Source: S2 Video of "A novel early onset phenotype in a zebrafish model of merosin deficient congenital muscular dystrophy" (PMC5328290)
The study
The authors use candyfloss (caf, lama2-/-) zebrafish, which lack normal laminin-α2, an extracellular matrix protein that helps anchor muscle fibres. They examine spontaneous coiling, the earliest motor movement of the embryo, in caf mutants and their wild type siblings, to see whether it could be useful for drug screening.

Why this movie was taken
It shows one caf embryo at 24 hours post fertilization; a companion video shows a wild type embryo. It is a single view with no panels and appears to be ordinary light microscopy, with no fluorescent marker. The caption says the embryo is dechorionated, but the first frame shows it inside a round envelope, presumably the chorion, and the last frame shows it free. In the study's assay, chorions were removed by hand with forceps and coils counted for the next 15 s. A full coil means the tail curves around the trunk and touches the head; incomplete ones were scored as partial. Frame interval, playback speed and scale are not given.

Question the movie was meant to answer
How does a caf embryo move around the time of dechorionation, how often does it coil, and how far does the tail travel each time?

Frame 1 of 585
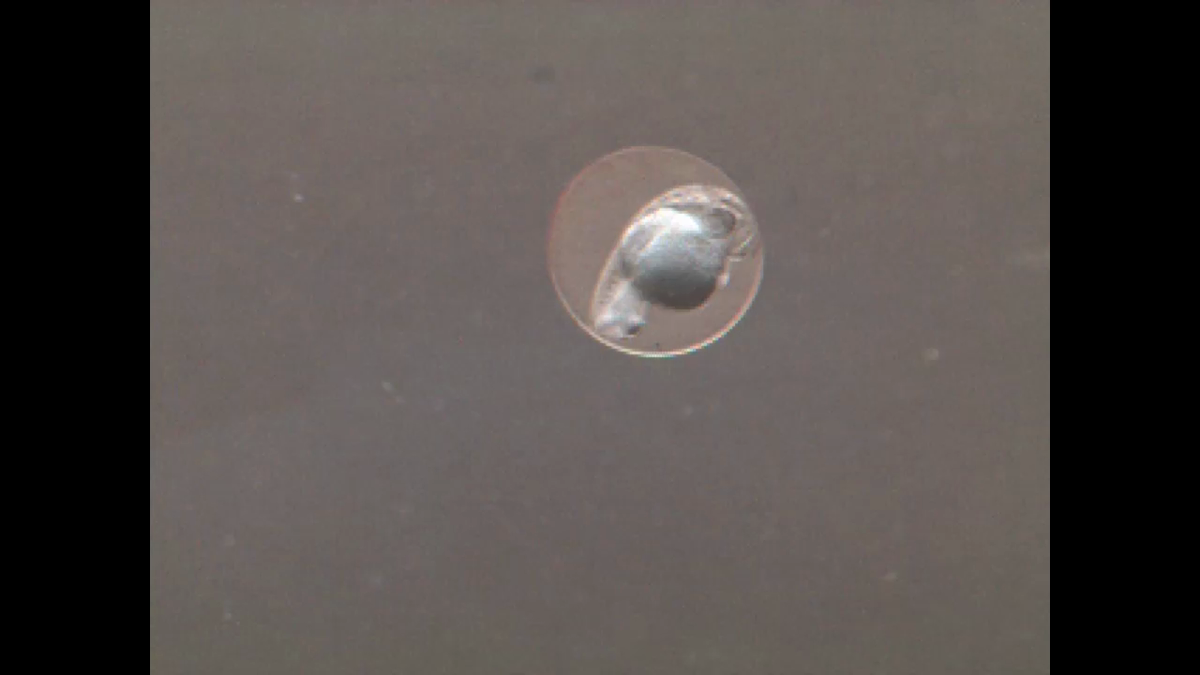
This caf embryo, at 24 hours post fertilization, is still folded around its yolk inside an intact chorion, with probably an eye at one end and the trunk bending into the tail at the other. The envelope confines the body, so the tail has little room to sweep. A single frame cannot say whether the curvature is resting posture or a contraction.

In wild type zebrafish, spontaneous coiling at this age comes from an immature spinal circuit: electrically coupled interneurons and motor neurons depolarize in rhythm, without needing input from the brain, and excite the axial muscle on one side at a time. The shortening fibres pull on the myosepta between somites, and this bends the tail toward the head. Laminin-α2 helps anchor fibre ends to that matrix. Without it, caf fibres are known to detach under load later in development, so force transmission could already be weaker here, although altered motor output could also change coiling.

Freeing the embryo will remove the mechanical confinement, and handling may itself provoke movement. Coil frequency will then report mainly on how often the circuit fires, while tail travel will reflect how much bending the muscle and its attachments deliver. Unlabelled optics reveal anatomy and movement, not fibre attachment.

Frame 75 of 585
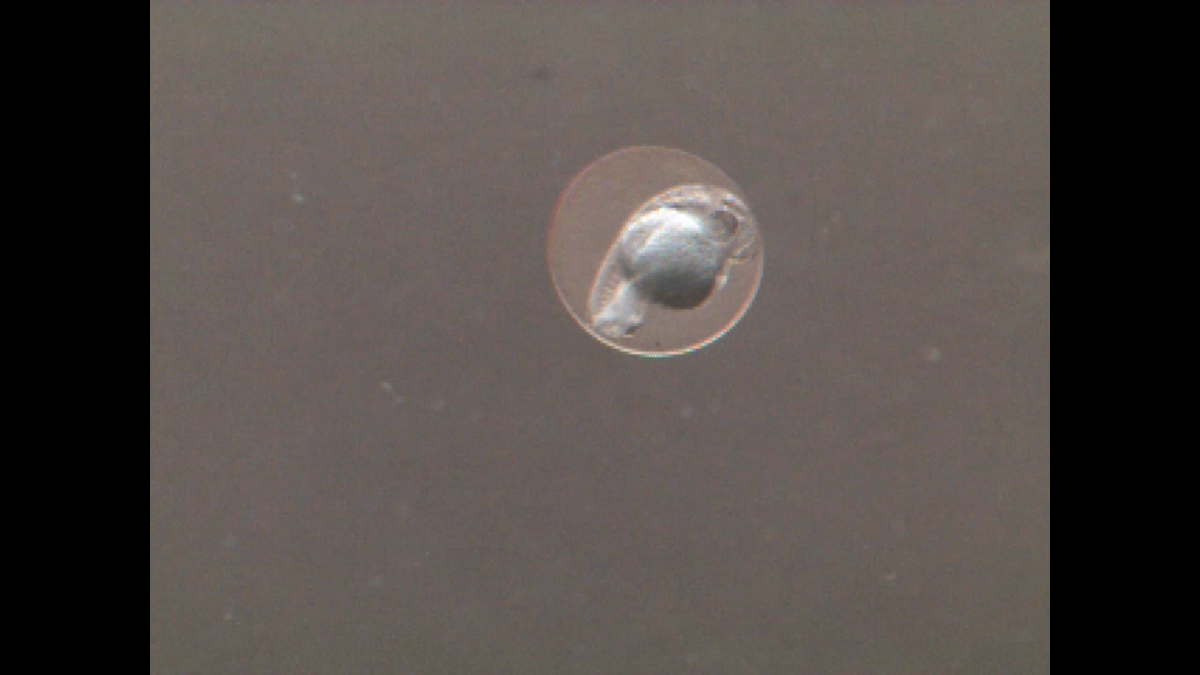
The caf embryo stays essentially at rest inside its chorion. The trunk keeps the same bend around the yolk, and the tail neither sweeps toward the head nor visibly relaxes. This helps with the question left open earlier: a coil is a brief twitch that relaxes, so curvature held this steadily is probably the embryo's folded resting posture. The segmented trunk muscle, faintly visible as repeating blocks along the outer edge of the bend, changes slightly in appearance, as does the eye. A small roll of the body or a focus change could explain both, so neither is evidence of contraction.

The spinal circuit is probably between bursts. In wild type embryos, coiling has already slowed from its earlier peak by about this age, and seconds can pass between coils. With the frame interval unknown, this quiet stretch cannot be read as a caf defect. It also says nothing about fibre attachment, because the muscle has not visibly been loaded.

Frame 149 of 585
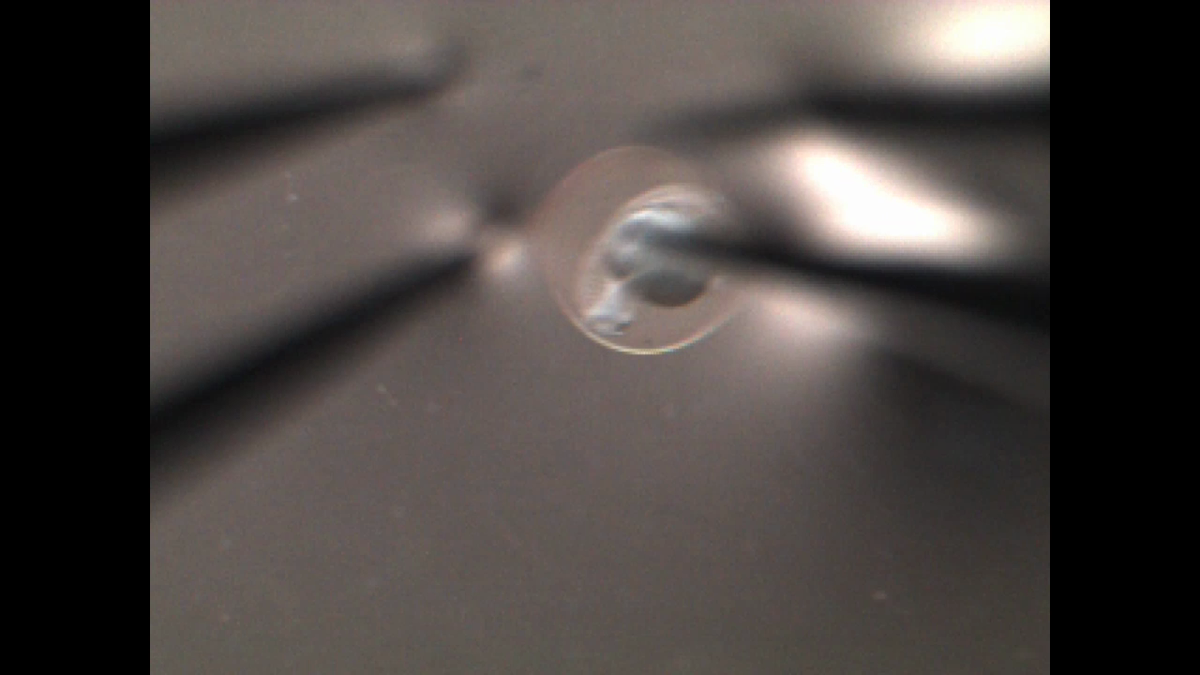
The caf embryo remains quiet in its chorion until the forceps arrive, keeping the same folded posture in every frame apart from a very slow drift of the trunk, probably a slight roll. Its spinal circuit therefore produced no visible twitch in this stretch, and a shadow passing over the dish partway through evoked none either. As the tips close in on both sides, the embryo and chorion shift slightly together while the tail keeps its bend. This is probably passive displacement rather than muscle contraction; the forceps hide the head.

The chorion still looks round and unbroken, so the tail remains confined. This acellular protein coat is normally softened by hatching enzymes around the second or third day, so at this age it has to be torn by hand. Wild type embryos this old can already answer touch, a response that begins at about 21 hours and runs from skin sensory neurons through spinal interneurons (PMC4179717). Coils right after release may therefore mix evoked and spontaneous activity. No such response is visible yet, and caf muscle strength remains untested.

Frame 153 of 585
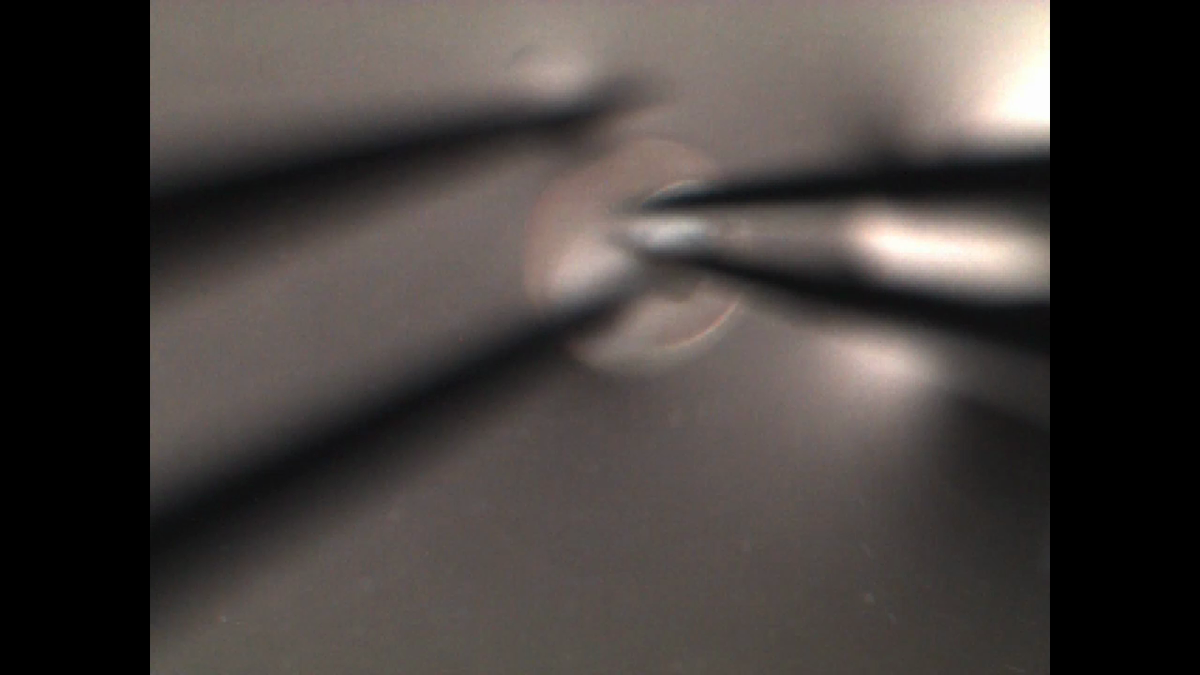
The chorion is now being gripped but still encloses the caf embryo: its rounded outline persists, and no tear or escaping tissue can be seen. Its edge softens as the second pair of forceps closes in, probably because the chorion is pushed out of focus, although slight flattening under the tips is possible. In other work, the 24-hour chorion is described as tough and elastic, so it can be pinched and dented before it splits.

While the trunk remains visible, it keeps its bend around the yolk and shows no coil. The instruments then cover most of the body, so a small contraction could go unseen. The grip probably also presses on the embryo through the fluid around it, which might excite its touch-sensitive neurons, but no response is visible. This short interval therefore cannot tell a silent motor circuit from a hidden twitch, and it does not yet test caf muscle.

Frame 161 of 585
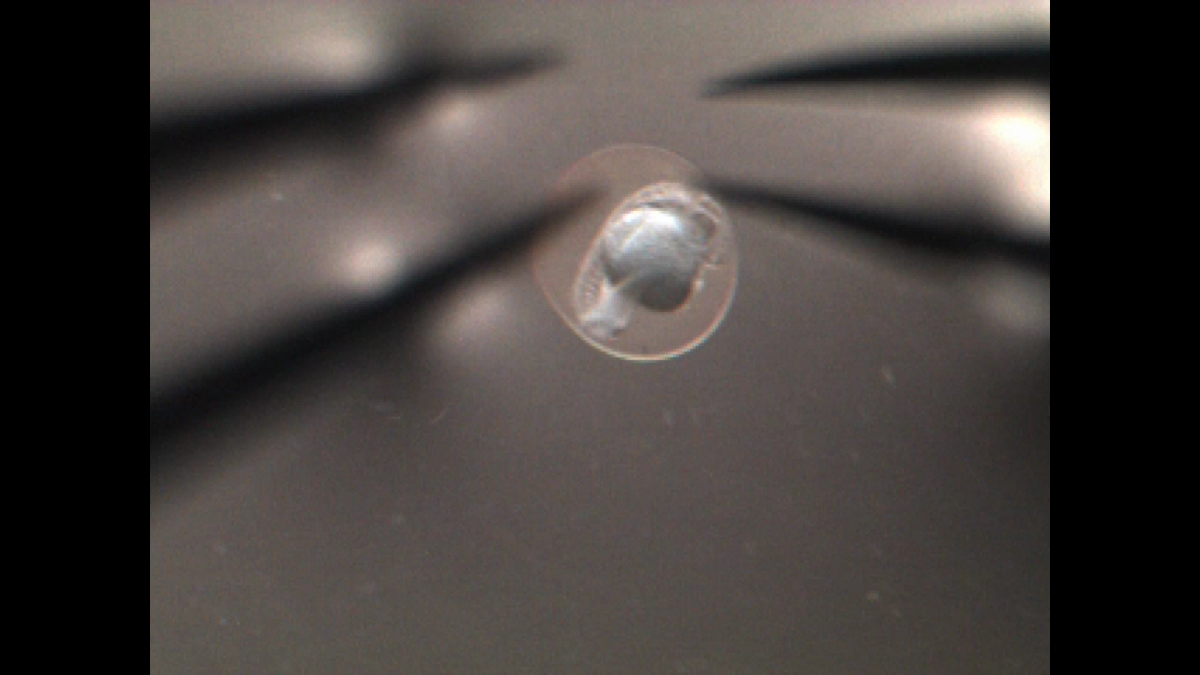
The caf embryo is still inside its chorion after this first pinch: the forceps open and draw back, and a continuous envelope still surrounds it, with no visible tear. One side of the chorion now looks angular, near a forceps tip. It may be dented, pulled or still lightly held, which fits a tough, elastic coat, though a small nick could be hidden under a tip.

As the instruments clear, the yolk and the segmented trunk muscle come back into view, the trunk still wrapped around the yolk. The embryo lies off-centre, which probably reflects passive displacement in the fluid inside the chorion. Once visible, it keeps the same fold and the tail does not sweep and relax, so there is no sign of a coil, spontaneous or touch-evoked. A brief twitch during the grip remains possible. The motor circuit may simply be between bursts, and caf muscle strength is still untested.

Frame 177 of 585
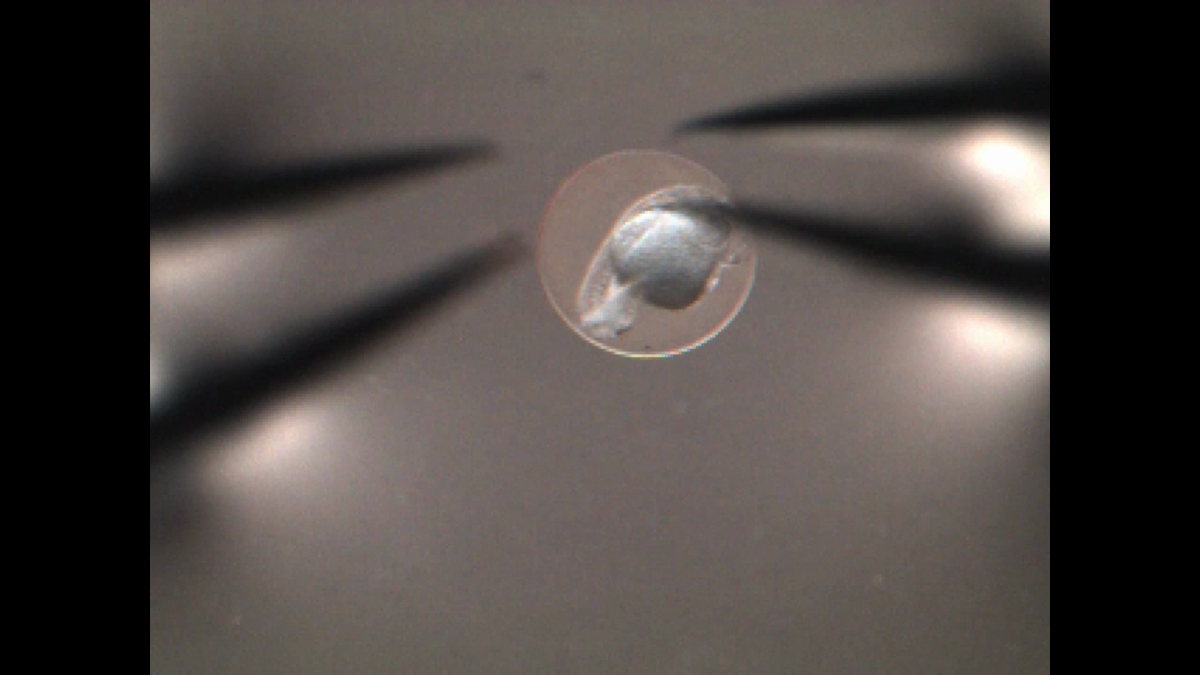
The chorion springs back to a round outline once the tip that was deforming it lets go, so the angular side seen earlier was elastic distortion rather than a tear. It stays egg-shaped while one pair of forceps is against it, even after the other pair withdraws, and rounds up as that contact ends. This recoil fits a resilient protein coat, probably helped by the pressure of the fluid it encloses. A large rip is now unlikely, but a small puncture could still seal or go unseen.

Inside, the caf embryo shifts and tilts a little with the envelope but keeps its trunk folded around the yolk, with no sweep and return of the tail. Repeated prodding has therefore evoked no visible coil. The chorion and its fluid may be cushioning the embryo from direct touch, or the circuit may simply not have fired. Neither possibility says anything yet about caf muscle strength.

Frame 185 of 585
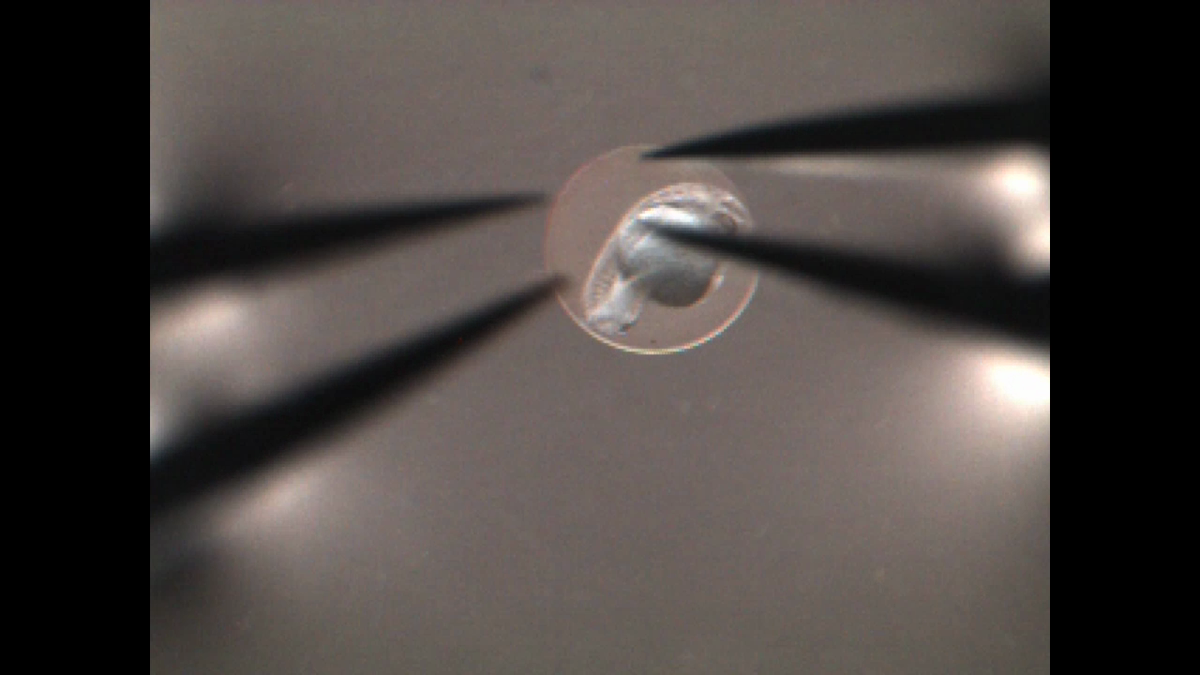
The caf embryo does not visibly respond as both pairs of forceps close in for another grip. Its trunk keeps the same fold around the yolk, and the tail shows no sweep and return. The somite blocks along the outer curve become easier to see as the overlying tip moves off them, and the whole body tilts slightly, which fits passive rolling better than one-sided muscle shortening.

The chorion still confines the embryo and stays nearly round with tips at its margin. One tip crosses the yolk in this view, but the yolk keeps its smooth outline and nothing leaks, so the tip probably lies over the chorion rather than inside it. The fluid beneath the chorion would then still separate the skin from direct touch, leaving sensory neurons perhaps only weakly stimulated. The lack of movement therefore remains uninformative about caf motor output or fibre anchorage.

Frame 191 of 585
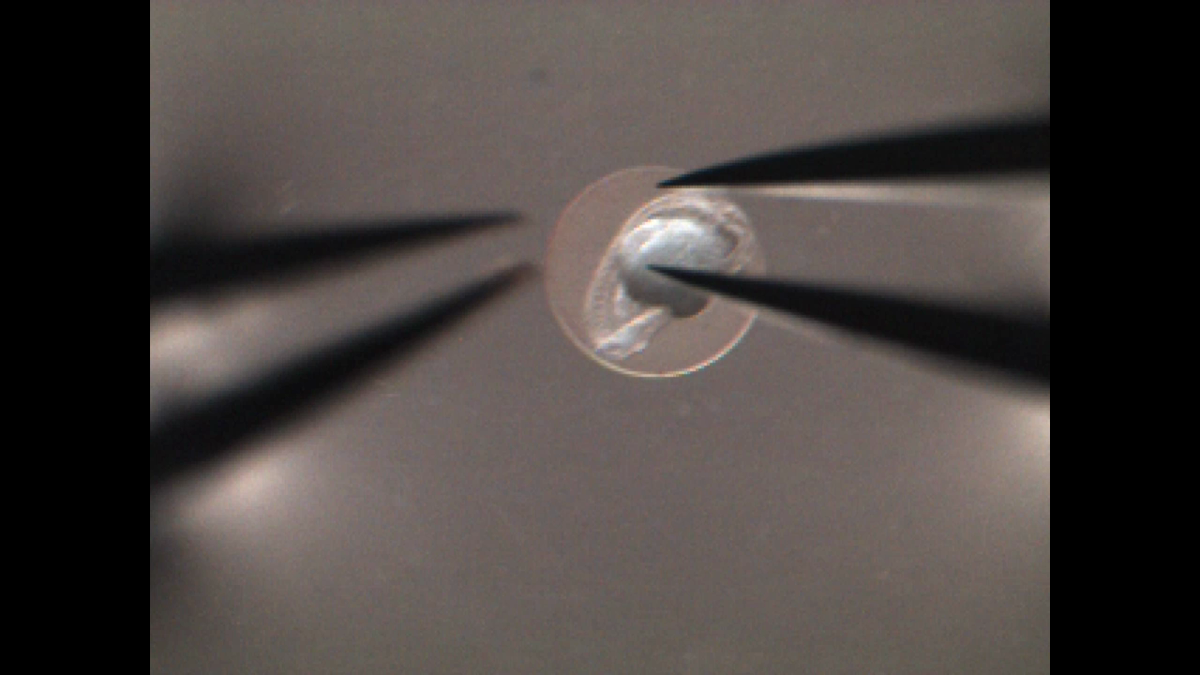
The caf embryo rolls slightly inside its still-intact chorion, most likely carried by the fluid as the forceps push the envelope along. The whole body turns together: more of the yolk comes into view, the head end, probably including the eye outline, becomes clearer, and the somite blocks and the tail stand out better at the opposite end.

The tail now looks like a distinct strip folded back toward the yolk. That change builds gradually alongside the roll, and the tail does not return, so it fits a new viewing angle better than a coil. A weak, slow contraction on one side cannot be fully excluded, because one forceps tip crosses the yolk and the view is tilting.

The chorion stays round even as one pair of forceps backs off slightly, so it has not been torn. The embryo turns easily within it, which supports the idea that fluid cushions it from direct touch. Neither its motor output nor its muscle attachments have yet been tested.

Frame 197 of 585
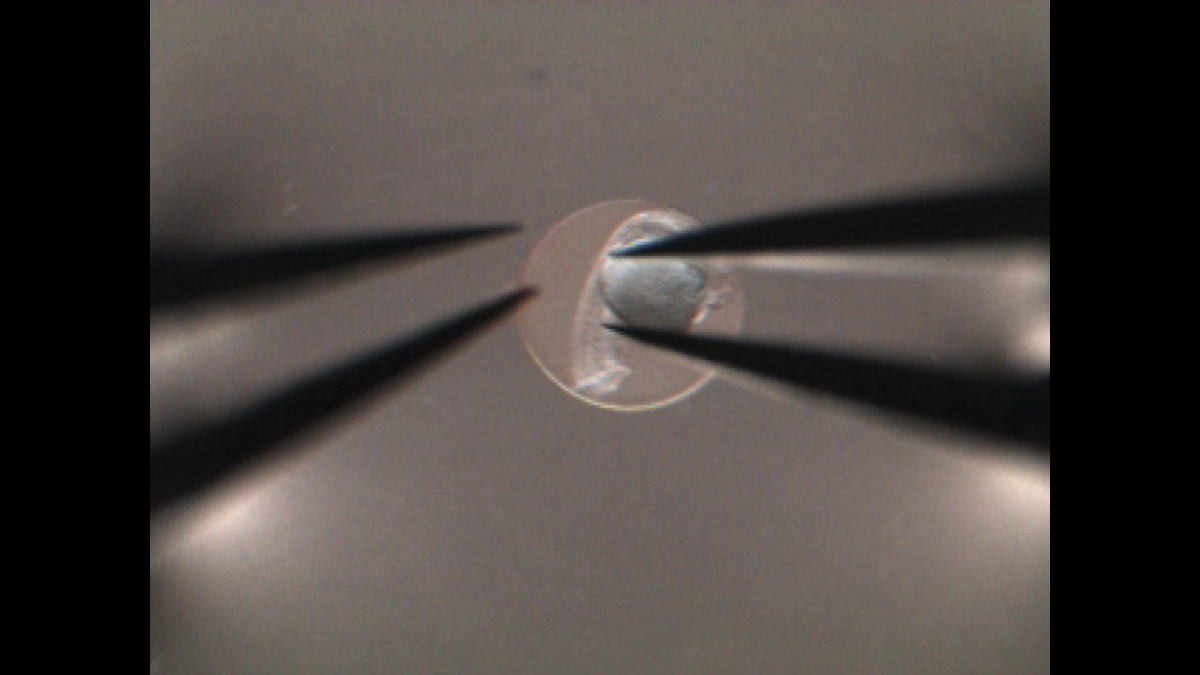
The caf embryo rolls further inside its chorion, and most of the turn comes in one quick step after a slower drift. The forceps shift abruptly at that same step and push the envelope along, so the embryo was probably turned by the moving chorion and fluid. The yolk, trunk and tail all change aspect together: the yolk comes round to a different face, the trunk with its somite blocks looks straighter along one side, and the folded tail shortens to a small tip.

A coil would bend the tail toward the head and then release it, and neither phase is visible. The tail's shortening as the body turns supports the earlier reading that its strip-like look came from viewing angle. Still, a brief contraction could have helped start so sudden a turn, and the forceps partly cover the body. The chorion remains round with no visible tear, so caf muscle has yet to show any clear bending.

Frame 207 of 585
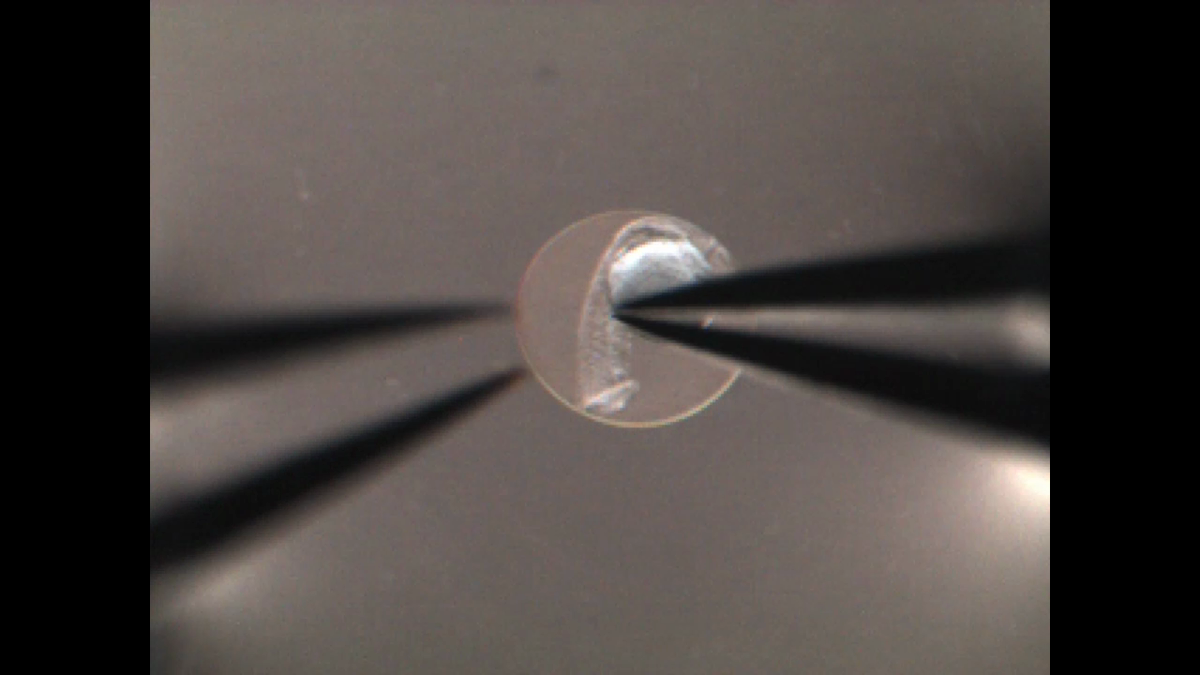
The caf embryo stays folded and shows no coil while one pair of forceps closes to a point over it, probably pinching up a fold of chorion, although the fold itself is not resolved. The trunk keeps its line of somite blocks and the tail keeps its short, tucked tip. A one-sided contraction should have swept that tip toward the head and back.

The yolk and head end shift slightly relative to the trunk as the tips meet, and part of the yolk disappears near the instruments. A small passive roll plus the covering forceps explains this better than muscle bending. The yolk's upper margin stays smooth with no leakage visible, so its brightening is probably light from the metal rather than damage.

The chorion is still round and untorn. This closer grip may press on the skin and excite touch-sensitive neurons, but no response is visible, and what the caf muscle can deliver is still unmeasured.

